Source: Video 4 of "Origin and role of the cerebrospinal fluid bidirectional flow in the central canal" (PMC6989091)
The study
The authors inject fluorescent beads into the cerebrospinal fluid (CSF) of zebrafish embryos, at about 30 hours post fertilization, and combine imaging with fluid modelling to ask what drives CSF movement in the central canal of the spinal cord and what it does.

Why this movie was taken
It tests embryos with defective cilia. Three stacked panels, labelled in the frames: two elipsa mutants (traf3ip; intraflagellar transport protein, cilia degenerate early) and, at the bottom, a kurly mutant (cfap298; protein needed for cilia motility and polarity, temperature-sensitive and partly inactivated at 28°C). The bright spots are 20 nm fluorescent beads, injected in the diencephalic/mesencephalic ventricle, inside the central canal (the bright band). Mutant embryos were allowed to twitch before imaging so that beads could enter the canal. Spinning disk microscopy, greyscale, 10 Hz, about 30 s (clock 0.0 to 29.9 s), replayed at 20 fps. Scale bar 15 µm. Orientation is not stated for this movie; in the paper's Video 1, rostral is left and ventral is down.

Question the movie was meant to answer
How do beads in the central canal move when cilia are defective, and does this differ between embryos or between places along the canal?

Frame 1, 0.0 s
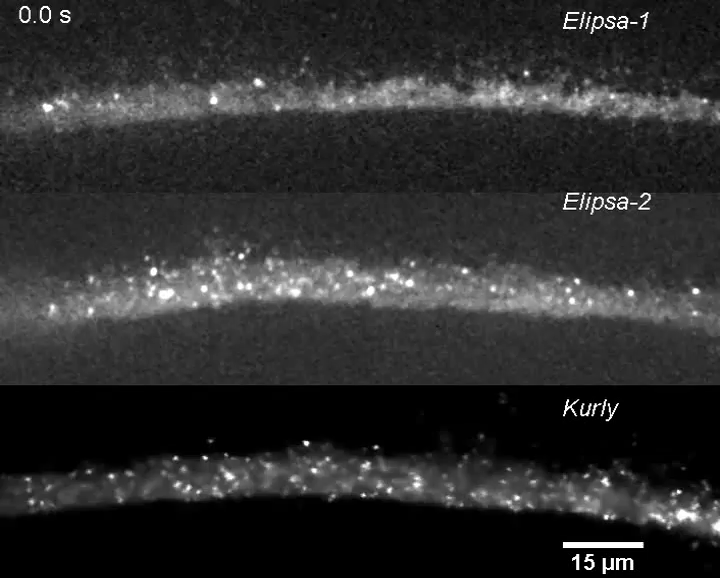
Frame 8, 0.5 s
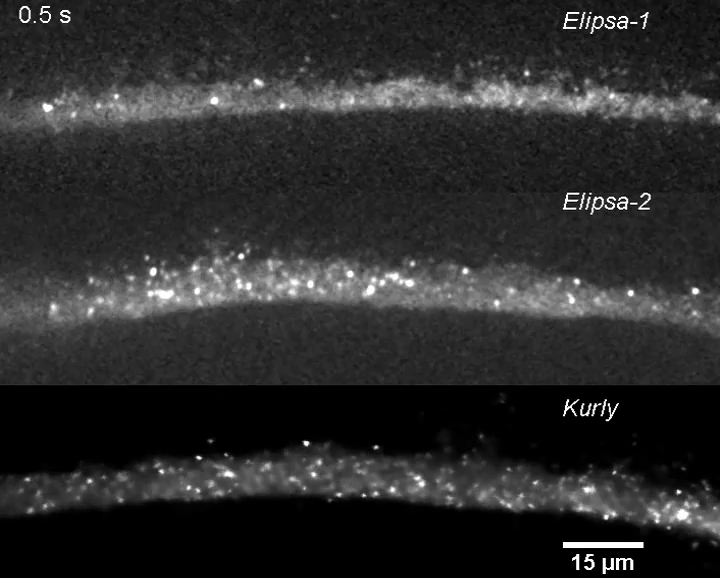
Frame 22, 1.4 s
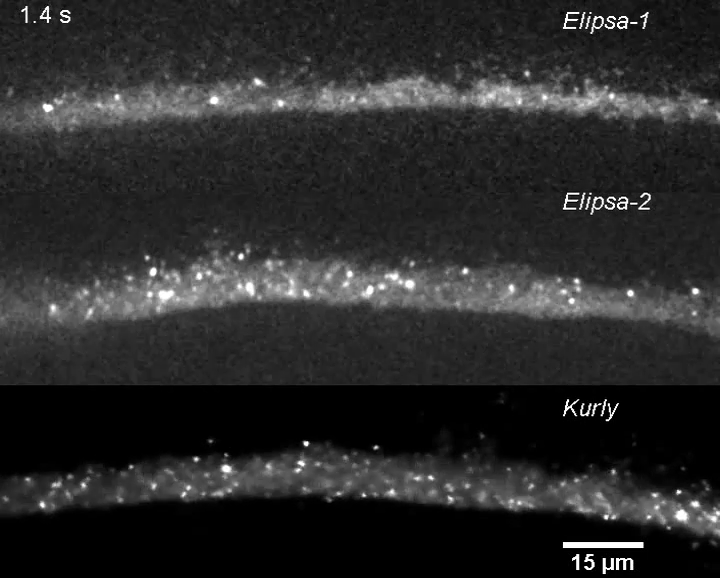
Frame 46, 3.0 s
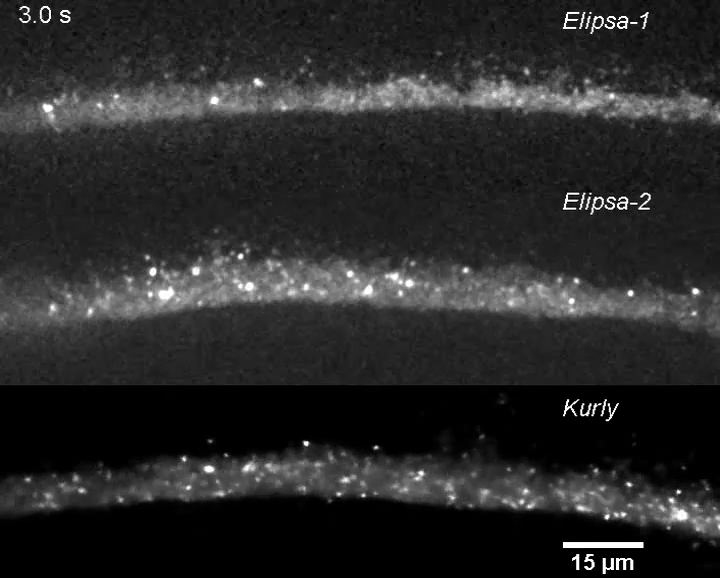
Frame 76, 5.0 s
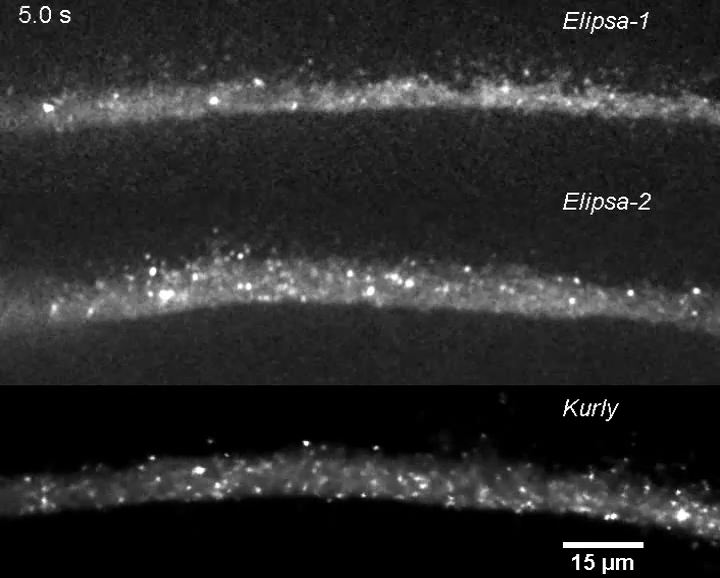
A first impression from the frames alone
Cluster shuttles between opposed streams for 30 s with little net travel. Seen: on the contact sheets the cluster goes headward when high and tailward when low, through several reversals. It stays within roughly 25 µm of canal and ends about 8 µm tailward of its start after a path of several tens of µm. Known: in a bidirectional profile, cross-stream exchange turns transport into shear-enhanced dispersion. Inference: mutant CSF can move at near-normal local speed yet carry large particles only slowly along the axis. This would reconcile local streaming with poor long-range delivery. It could also be a closed local recirculation cell, which differs from random layer switching.

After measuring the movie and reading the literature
Mutant bead cluster shuttles in ordinary two-way flow
In one zebrafish embryo with partly defective cilia, a single bright clump of beads tended to drift toward the head when high in the spinal canal and toward the tail when low, ending about 7 µm from its start; the two opposed streams with eddies that the authors already report for this movie are enough to explain it, and one clump cannot show slow delivery along the canal.

Two tests that the wider claim needs are missing. A matched wild-type comparison failed for lack of tracks (2 independent wild-type tracks), and delivery over hundreds of micrometres cannot be read from 30 s of one field.

What is seen is one clump in one kurly embryo. After removing repeated frames, I followed it through 300 unique frames. It covered 25.7 µm of canal, with a smoothed path of 73 µm and nine reversals, and finished 7.4 µm tailward. Its direction depended on height: +3 to +4 µm/s in the lower third and -3.4 µm/s near the roof, beyond 270 of 270 circular shifts, and also within two stretches free of the doubtful link. That link, at 15.4-15.7 s, makes the net distance less firm than the height rule.

The likeliest cause is passive carriage by two opposed streams. Mean flow shows both streams over most of the field, with peak speed close to wild type by the same method (6.5 against 6.0 µm/s), and the clump's velocity correlates with the other beads' (r=0.64). The fit is imperfect: signs agree in only 20 of 30 one-second bins, the mean field is three times too weak, and bead tracking finds no clear tailward mean in the lower half around x 140-260 px. A fall of about 5 µm near 8-9 s coincides in place with average downward motion of other beads, which suggests an eddy; its cause is inferred. It is not sealed: 12 of 12 upper crossings by other tracks at that plane run headward.

The wider inference, that mutant fluid carries large particles only slowly, is not supported. The clump is not representative: 8 of 10 other de-duplicated kurly tracks are mostly directed, with a median net of 15 µm in 10 s. Back-and-forth tracks also occur in the canal isolated by ablation (5 of 11) and in wild type (1 of 2), too few to compare. A rough simulation makes the clump's range unremarkable, and the authors' theory predicts that above about 40 nm radius larger particles travel faster.

The source paper describes this movie as bidirectional flow with several vortices, models vortices from patchy cilia, and derives shear-enhanced dispersion. The bead-front defect in kurly was published earlier (PMC6143598). What is left is one clump's path, an illustration of described flow. Whether eddies reduce dispersion of large cargo would need many long tracks of known particle size in mutants and siblings.

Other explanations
1. Closed recirculation cell (about 10% as sole cause). For: three headward turns at 27.5-32.3 µm, downward bead motion there. Against: at the x=145 px plane 12 of 12 upper track crossings by other beads (cluster excluded) go headward, spread over 3-30 s, so no sealed in-plane barrier. These are track fragments, not proven distinct beads. A leaky vortex remains compatible.
2. Brownian layer switching only (about 20%; overlaps with the main view). For: simulated 30 s ranges have medians 16-29 µm and detrended net 9-24 µm, so 25.7 and 7.4 are unremarkable. Against: the 5 µm directed crossing; the simulated profile was not zero-flux (drift about -10 µm), so it is a rough guide.
3. Identity swap at 15.4-15.7 s (about 15%). It would void the net distance, not the height rule.
4. Mutant-specific slow axial carriage of large particles (about 5%; untested). Against: other kurly tracks are mostly directed, 8 of 10 with net/path of at least 0.4, median net 15 µm in 10 s; the authors' theory predicts larger particles above about 40 nm travel faster. 
5. Display artefact or drift (<2%): stuck beads stay put, repeats removed.

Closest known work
PMC6989091 (source, opened): same movie, two-way flow, vortices and dispersion theory. Left over: the path of one cluster.
PMC6143598 (Sternberg et al. 2018, opened at passages): cfap298 (kurly) embryos carry beads only to rostral canal; beads in the canal show two-way flow and 'local vortices'. Same mutant and tracer idea; no local kurly track in the passages read.
PMC12344991 and PMC12779159 (search results only, not opened): models of ciliary transport in ventricles and in mucus.

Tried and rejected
My earlier claim that WT spots are as confined as this cluster: withdrawn. It rested on 42 overlapping windows that reduce to 2 independent tracks. The same overlapping windows had kurly more directed than WT (straightness 0.79 against 0.15), also not usable. A check tracks were filtered automatically; at least one kurly track (range 41.9 µm) shows a straight hop and looks like an identity jump.
Closed cell as a sealed barrier: rejected. Whole-movie tracks in a check: discarded for jumps up to 103 µm and a crop cutting the WT canal. Levelling of the axial MSD (129 to 139 µm² from 8 to 16 s): not used, one track. Net drift in the simulation: not used.

